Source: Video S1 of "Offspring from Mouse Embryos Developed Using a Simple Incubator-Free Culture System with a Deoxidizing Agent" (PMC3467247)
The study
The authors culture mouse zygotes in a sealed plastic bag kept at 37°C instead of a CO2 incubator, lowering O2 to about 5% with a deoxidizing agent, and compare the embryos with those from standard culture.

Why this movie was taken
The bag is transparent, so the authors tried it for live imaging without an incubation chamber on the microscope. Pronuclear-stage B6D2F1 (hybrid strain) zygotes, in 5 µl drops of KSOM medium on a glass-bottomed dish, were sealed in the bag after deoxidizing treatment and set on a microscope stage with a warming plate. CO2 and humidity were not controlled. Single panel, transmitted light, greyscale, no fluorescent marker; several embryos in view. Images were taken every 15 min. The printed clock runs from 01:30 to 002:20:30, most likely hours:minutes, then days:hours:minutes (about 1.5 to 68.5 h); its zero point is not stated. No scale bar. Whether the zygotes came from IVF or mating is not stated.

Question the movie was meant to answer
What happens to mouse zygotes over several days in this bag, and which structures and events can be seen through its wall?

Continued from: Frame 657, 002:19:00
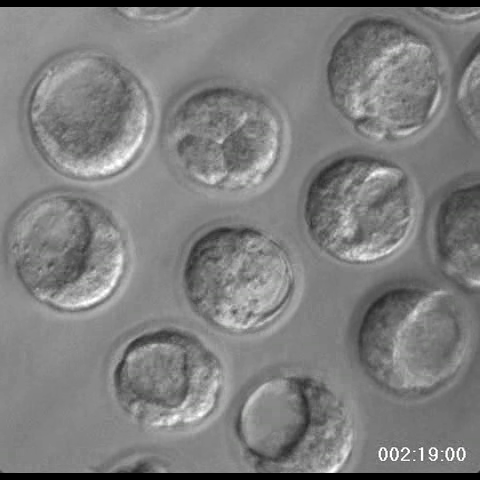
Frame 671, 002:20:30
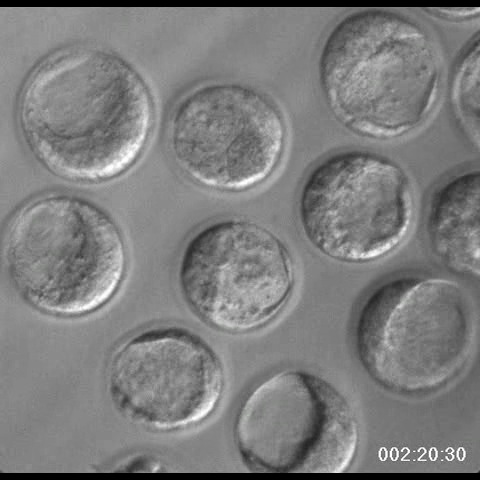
The blastocysts end the movie in net expansion, with fluid pumping now outpacing leakage. The neighbour of the lowest, which had not refilled by 19:00, rounds out its angular cavity from 19:30 until it spans most of the embryo, so its wall has resealed. The upper-left embryo enlarges further, and the lowest and lower-right cavities widen, leaving the other cells as a crescent. The mid-right embryo trades its internal folds for one broad area with a crisp edge, probably several small lumens merging. The lower-left cavity's boundary blurs without shrinkage, so rotation or focus is likelier than leakage.

The upper-central embryo's cell borders fade until only one stays clear, supporting late compaction, about a day behind its neighbours. The fragmented central embryo's pale area now spans more than half its width beneath a thin outer wall, with darker cells packed to the other side, so it too has probably formed a cavity, though its granular interior leaves some doubt.

Seven of the nine embryos in clear view have thus cavitated in the bag, and the fragmented one is a probable eighth. None has visibly hatched, and the movie alone cannot show lineage quality or isolate the effect of low oxygen.

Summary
These mouse zygotes carried out preimplantation development: cleavage partitioned the egg, adhesion made a compact morula, and outer cells then sealed and probably pumped fluid. Nucleolus precursor bodies vanished between about 05:45 and 07:00, and each zygote timed cleaved about 1.5-2 hours later, the first by 07:30 and the last by 08:45. About 17-18 hours later came the second cleavage (001:00:45-02:15, one straggler by 04:45), then a faster third (001:09:30-14:15 for most). Compaction spread from about 001:13:15 to 18:15. The fourth cleavage loosened the cells, probably through mitotic rounding, and most embryos recompacted by 002:01:00. Cavities appeared from about 002:09:30, filled over hours, and in four embryos collapsed within one 15-minute interval before refilling. By 002:20:30 seven of the nine embryos in clear view had cavitated, and the fragmented central one, pale and thin-walled on one side from 002:15:30, probably had too. The upper-central embryo compacted about a day late. Unlabelled cells cannot show genome activation, pump activity or lineage.

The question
Partly answered. Most zygotes developed to blastocysts in the bag within the 68.5-hour clock: one-cell at 01:30, second cleavage at 001:01:30, compaction and its loosening at 001:18:15, cavities at 002:13:45 and expansion at 002:20:30. Through its wall one can follow the zona, polar bodies, some pronuclear nucleoli, cleavages, fragments, compaction and cavity cycling. Overlap hides exact cell counts after about four cells, and the inner cell mass cannot be identified with certainty. No hatching is visible. With no incubator control, normal-oxygen bag or embryo transfer in the movie, it cannot say whether timing or quality matches standard culture, or what low oxygen contributed.

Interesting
1. Blastocysts collapse and refill on separate schedules: the upper-left, upper-right and lower-left ones twice each, the neighbour of the lowest once. Transient junction opening, perhaps during division, could explain this; bag conditions might also contribute, and even in human blastocysts the mechanism is unresolved (PMC10546075). The cycling is clear, the cause a guess. Test: image ZO-1 and H2B reporters with a fluorescent dextran leak assay, in bag and incubator.

2. Compacted embryos loosen around the fourth cleavage, then flatten again. In other work dividing eight-cell blastomeres round up and bulge from the compacted embryo (PMC2781390), so mitotic rounding may temporarily overcome adhesion, perhaps giving cells a chance to change position. I am fairly sure of the sequence, less of the cause. Test: image E-cadherin, myosin and chromatin together, and block mitotic entry.

3. The upper-central embryo had a long two-cell stage (about 21 hours, unless one sister divided earlier out of focus) and third cycle (about 11-12 hours), kept large cells, and compacted only near the end. Slow genome activation or chromosome errors could link these delays. This is one embryo, so confidence is low. Test: track many slow embryos, with EU labelling for transcription in sampled siblings and single-cell karyotyping.

